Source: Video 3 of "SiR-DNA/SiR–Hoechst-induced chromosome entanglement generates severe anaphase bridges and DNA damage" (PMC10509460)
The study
The authors use spinning-disk confocal live imaging of four human cell lines (RPE-1, DLD-1, HeLa and U2OS) to test whether SiR-DNA (SiR-Hoechst), a far-red fluorescent DNA dye widely used in live cells, affects mitosis.

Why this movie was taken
It is the DLD-1 (human colorectal adenocarcinoma) example in a set of one movie per cell line. Two panels are side by side. Left, "AdV-H2B": control cells infected with adenovirus to express histone H2B-RFP, which marks chromatin. Right, "SiR-DNA": cells incubated with 100 nM SiR-DNA for 2 h before imaging; for this cell line 10 µM verapamil was used to block efflux pumps. Both panels show the DNA signal in blue on a pale background, darker blue apparently meaning more signal. 63x objective, 1 µm z-slices covering the spindle; whether frames are projections is not stated. Imaging interval 1 min; the printed clock reads 23 min in the first usable frame and 47 min in the last. No scale bar is visible.

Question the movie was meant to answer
How do the chromosomes behave through mitosis in SiR-DNA-labelled DLD-1 cells compared with H2B-RFP-expressing cells, and do the two differ at any stage?

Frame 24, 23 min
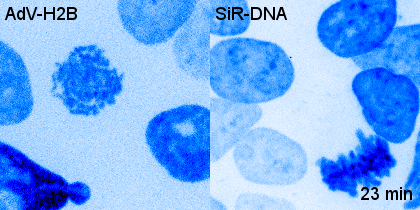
Each panel follows one dividing DLD-1 cell among interphase neighbours, and by 23 min the two are at different stages. H2B-RFP reports chromatin through a nucleosome protein, whereas SiR-DNA binds DNA directly in the minor groove, so it could disturb condensation, the resolution of sister arms or segregation. Verapamil, which keeps the dye inside, is a second difference. Both cells begin at 0 min with condensed threads and draw them together at about 2-4 min, so they enter mitosis nearly together. The H2B cell has an edge-on plate by about 11 min and takes in its last stray chromosome by 14 min. The SiR-DNA cell builds a plate almost as early but leaves a few chromosomes outside it, the last joining at about 19 min. Unattached kinetochores on such stragglers would keep the spindle checkpoint on and hold back APC/C.

At 22-23 min the H2B cell's plate shortens and widens into a rounded cluster whose chromosomes gather into two opposed arcs with a paler zone between. This is most likely anaphase onset, with sisters just parting. The SiR-DNA cell still holds a broad edge-on plate with arms projecting from both faces, as in metaphase. That ragged outline alone is not evidence of a dye effect; the test will be whether its sisters separate cleanly.

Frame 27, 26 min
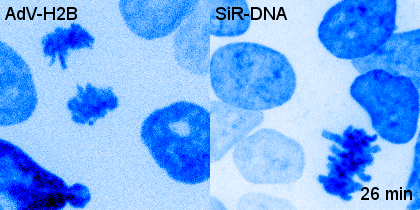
The H2B cell completes its sister separation: the two arcs of 23 min are two sets by 24 min, with arms still strung between them, and these are clear of each other by 25 min. At 26 min they are slightly further apart and more compact. APC/C has presumably triggered cohesin cleavage, letting kinetochore microtubules pull the sisters poleward while the spindle elongates. Arms trail from the facing sides, longest in one set, as expected when centromeres lead, and no chromatin bridge remains visible between the sets. The sets part across the faces of the earlier edge-on plate, so the split follows the axis its spindle already had.

The SiR-DNA cell keeps its sisters together in one plate, which has swung round by roughly 40 degrees in three minutes. Its spindle is probably rotating, perhaps through cortical dynein pulling on astral microtubules. Arms still project from both faces, one of them long. Both cells entered mitosis at nearly the same time, so this one is now in a longer metaphase than its partner. Its last chromosome also aligned about 5 min later, which accounts for part of the lag, and a single pair cannot make it a dye-induced delay.

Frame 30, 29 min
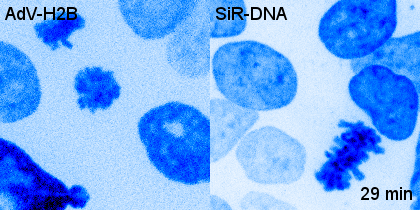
The H2B cell is in later anaphase, and its two sister sets are tidying up more than moving apart. The long arms trailing from one set at 26 min have shortened to a stub by 29 min, as expected when centromeres lead and the arms are drawn in behind them; continued condensin-driven compaction may help. No bridge or lagging chromosome is visible between the sets. Their separation in the image has barely grown, while both have shifted relative to the neighbouring nuclei and the other set has become a rounded disc. That set has probably tilted to show its face, so some spindle elongation could be hidden in depth. Neither set shows clear decondensation yet.

The SiR-DNA cell remains in metaphase. Its plate keeps the same length and thickness but swings back by about 10 degrees, so its spindle is rocking rather than turning steadily one way. Arms still stand out from both faces, and no gap divides the sisters. Either the checkpoint is still unsatisfied or APC/C has not yet degraded enough securin and cyclin B; chromatin alone cannot distinguish these.

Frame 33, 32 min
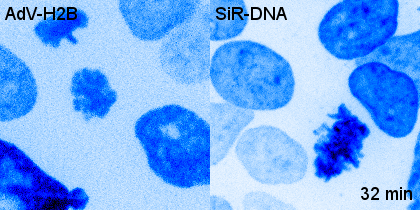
The SiR-DNA cell probably begins anaphase in this interval. Its plate holds its length to about 30 min, then by 32 min becomes roughly a tenth shorter and thicker across its faces, while faint chromatin appears beside one face and dense spots scatter through the interior. The H2B cell's edge-on plate shortened and widened in the same way in the minute or two before its sisters became two sets. Cohesin cleavage with kinetochores starting to pull is therefore the likelier reading, about 9-10 min later than in the H2B cell although both entered mitosis together. Tilting of the plate could add to the change. No gap runs along the plate yet, and the faint arms remain close to it, so they need not be misaligned chromosomes.

The H2B cell changes little: its sister sets stay well apart without a visible bridge. Both are very slightly paler than at 29 min, perhaps the first loosening of chromatin. One disc has become more lobed, with a notch in its rim, perhaps early nuclear reshaping or just tilt, and the other set keeps its stubby arm.

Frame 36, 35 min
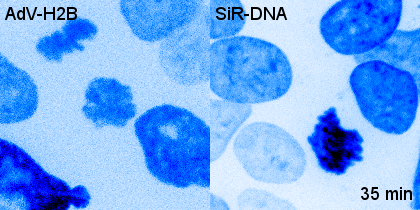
The SiR-DNA cell appears to be pulling on sisters that do not come apart. Between 32 and 35 min the former plate goes on shortening along its length and thickening across its faces until it is nearly round, with pale margins on both sides of an increasingly dense core and still no gap. At the equivalent point the H2B cell's chromosomes gathered into two outer arcs and left the middle pale; here the densest chromatin stays in the middle. That fits sister arms held together at the equator while kinetochores pull outward, although neither kinetochores nor spindle is marked. Continued tilting, or two sets overlapping in depth, could contribute. The interphase nuclei around it keep their signal, so the darker core is a change in this cell, but stacking of chromatin could produce it without extra condensation.

In the H2B cell, both sister sets drift together with only a small gain in spacing. Both become paler and larger while neighbouring nuclei hold steady, which points to early decondensation about 13 min after anaphase onset. One set is now a waisted bar and still carries its stub on the side facing its sister.

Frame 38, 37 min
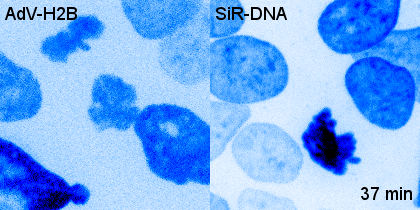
The SiR-DNA cell's chromatin starts to be divided while its sisters remain joined. From 35 to 37 min the rounded mass takes on a new long axis, about 60 degrees from that of the former metaphase plate and so closer to the direction in which the spindle should pull. A notch deepens in one flank, setting off a lobe from which a single arm protrudes at 36 and 37 min. A dense band still runs through the middle with a paler lobe on each side. The likeliest reading is a failing anaphase in which arms are stretched across the equator and a cytokinetic furrow has begun to indent them from one side, though no membrane is marked. Two sister sets overlapping in depth would look similar until a gap opened. The protruding arm is not by itself evidence of missegregation.

The H2B cell's sister sets drift together at nearly unchanged spacing, without a visible bridge. They continue to pale and enlarge, as expected for chromatin decondensing after a clean separation. The stub persists on the side of one set that faces its sister.

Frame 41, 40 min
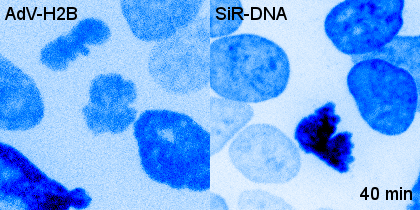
The SiR-DNA cell's chromatin mass is being cut into two lobes that remain joined along one side. From 37 to 40 min the notch deepens steadily into a narrow cleft reaching the dense core, and the protruding arm shortens to a small knob. The cleft runs roughly parallel to the former metaphase plate, where the division plane should lie. With its one-sided, gradual advance, this fits a furrow ingressing on unseparated sisters better than a gap opening as sets are pulled apart: the H2B cell's sisters parted within about two minutes, from both ends of the plate. One-sided furrows also occur in normal cells, so the asymmetry alone means little. The lobes are unequal and dense chromatin still crosses the hinge, which could be a broad bridge or, less likely, overlap in depth.

The H2B cell's sister sets keep their spacing and continue to pale and enlarge. One now has notches on both sides and looks two-lobed. About 18 min into anaphase, this probably reflects reshaping of the nucleus as it re-forms, though tilt could contribute and no envelope is marked. The other set's stub is smaller but still visible, without a bridge.

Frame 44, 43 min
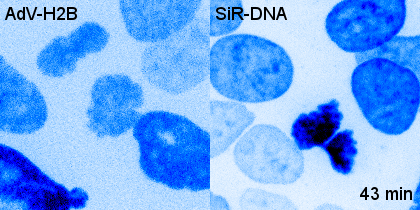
The SiR-DNA cell is probably dividing its chromatin mass without having cleanly parted its sisters first. Between 40 and 43 min the cleft extends almost through the mass while an indentation grows on the opposite side, leaving two unequal lobes, one nearly twice the area of the other, joined by a narrow neck. The lobes swing apart a little as the neck thins, but their facing edges stay smooth and close while their outer edges stay ragged, the reverse of anaphase sets with trailing arms. The probable cause is a cytokinetic furrow closing from both sides on entangled sister chromatin, but no membrane is marked here. In this study's movies of other SiR-DNA-treated cells the chromatin takes the same two-lobed shape, including a U2OS cell with labelled tubulin whose spindle fails to elongate. The neck is therefore probably a chromatin bridge, although some overlap in depth remains possible, and one cell cannot separate dye from verapamil or chance.

The H2B cell's sister sets become smoother and slightly fuller, with one set's notches softening and the other's stub merging in. This fits nuclear reformation and continuing decondensation after clean segregation.

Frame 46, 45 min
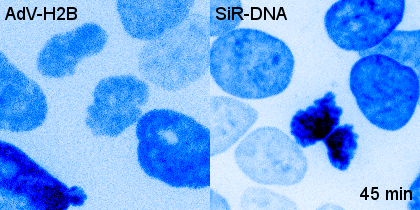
The SiR-DNA cell's chromatin appears trapped at the division site: the pinching that cut it into two lobes has largely run its course, but the lobes are not leaving each other. From 43 to 45 min their centres gain no distance, and they stay pressed along the same thin cleft and joined at a narrow neck, with dense chromatin converging on it from both sides. Ordinary sister sets whose overlap was ending should keep parting, so this stasis favours a furrow closed on entangled chromatin. In other cells, chromatin left in the intercellular bridge delays abscission through Aurora B (PMC8699595), but nothing here reports that. Both lobes keep their size, density and ragged outer edges, so there is no clear sign of decondensation.

The H2B cell keeps rebuilding separate daughter nuclei: one set's waist fills out and the other's notch shallows, as expected for chromatin decondensing and expanding within re-forming envelopes.

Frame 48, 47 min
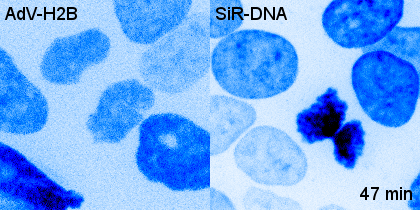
The SiR-DNA cell's two chromatin lobes remain held together at the probable division site, with no sign of recovery by the end of the movie. From 45 to 47 min they stay tethered at the narrow neck without moving apart, and their densest chromatin lies beside it and along the facing edges, while ragged arms point outward. This supports entangled sisters pinched by a furrow, though without a membrane marker that remains an inference, as does any cutting of DNA. Both lobes stay dense about 15 min after the probable start of anaphase; the H2B cell's sets were already paling and enlarging at a similar interval.

The H2B cell's daughter nuclei remain separate and paler; one is smoother and fuller. The other's notch deepens again, so its shallowing at 45 min was not steady rounding.

In this pair, the clearest difference lies in sister resolution at anaphase, consistent with DNA-bound dye hindering disentanglement. Hoechst dyes, the DNA-binding part of SiR-DNA, are reported to interfere with topoisomerase II (PMC3187808), a possible route not tested here. The SiR-DNA cell also reached anaphase about 9-10 min later. One cell per condition, with verapamil on only one side, cannot prove the cause of either.

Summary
Mitotic cells align condensed chromosomes through microtubule-kinetochore attachment, then cleave cohesin once the spindle checkpoint is satisfied. Topoisomerase II must also remove the remaining DNA links so that sisters can part before cytokinesis. Both cells condense and gather their chromosomes in the first 4 min. The H2B-RFP cell aligns its last stray by 14 min, begins anaphase at 22-23 min and has two clear sets by 25 min. Their trailing arms draw in, with no visible bridge. From about 32-35 min its chromatin becomes paler and fuller, consistent with decondensing daughter nuclei, one of them still notched at 47 min.

The SiR-DNA cell aligns its last stray at about 19 min and holds one ragged plate that swings round until 26 min and then rocks. At 31-32 min the plate starts to shorten and thicken, probably anaphase onset, and by 35 min it is a round, dense-cored mass with no gap. A cleft enters from one flank at 36-37 min and crosses most of the mass by 43 min. Two unequal, dense lobes stay pressed together at a narrow neck through 47 min. The cell probably furrowed across unresolved sisters, although neither furrow nor spindle is marked.

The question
The movie answers this for one pair of cells. Both enter mitosis and form plates at similar times, then differ at three points. Alignment of the last chromosome is about 5 min later in the SiR-DNA cell. Anaphase onset is about 9-10 min later. Above all, the H2B cell parts its sisters within about 2 min, whereas the SiR-DNA cell thickens, rounds up and is pinched into two lobes that remain joined or touching, without the decondensation seen in the control. This indicates failed sister resolution with a broad chromatin bridge. Overlap in depth is not excluded, but the failure recurs in this study's SiR-DNA movies of RPE-1, U2OS and HeLa cells, where it is described as severe chromatin bridges. The delay is less general: in the paired U2OS movie the SiR-DNA cell reaches its failed anaphase before the control. In HeLa cells, topoisomerase II inhibition lengthens metaphase (PMC7231051), so a delay could share that cause. The original description of SiR-Hoechst found no extra bridges or mitotic delay (PMC4600740), so conditions probably matter. One cell per condition, and verapamil in only one, prevent assigning cause or frequency from this movie alone.

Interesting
1. The SiR-DNA lobes have smooth facing edges and ragged outer edges (43-47 min), the reverse of trailing anaphase arms, and SiR-DNA-treated U2OS and HeLa cells in the companion movies take a similar shape. A furrow may have compressed or cut the chromatin; I am moderately confident of compression. Membrane or anillin imaging would show a furrow; γH2AX staining would test for DNA damage, and PICH for ultrafine bridges.

2. Interphase nuclei in the SiR-DNA panel differ several-fold in apparent signal, with little change over time. Dye uptake or efflux may vary between cells, so the effective dose would too; DNA content and focal depth could contribute. Confidence is low. Integrating dye through full z-stacks against an independent DNA-content measure, with and without verapamil, then relating it to each cell's outcome, would test this.

3. A bright, misshapen nucleus in the H2B panel puts out a rounded bud: a small nub at 15 min grows to near full size by about 20-23 min and persists to 47 min. Growth from the nuclear edge favours a bleb or herniation over an adjoining micronucleus, perhaps from stress of infection, H2B overexpression or confinement; movement in depth could add to the apparent growth. The bud is clear, its cause uncertain. Lamin and cGAS labelling, with uninfected controls, would help.

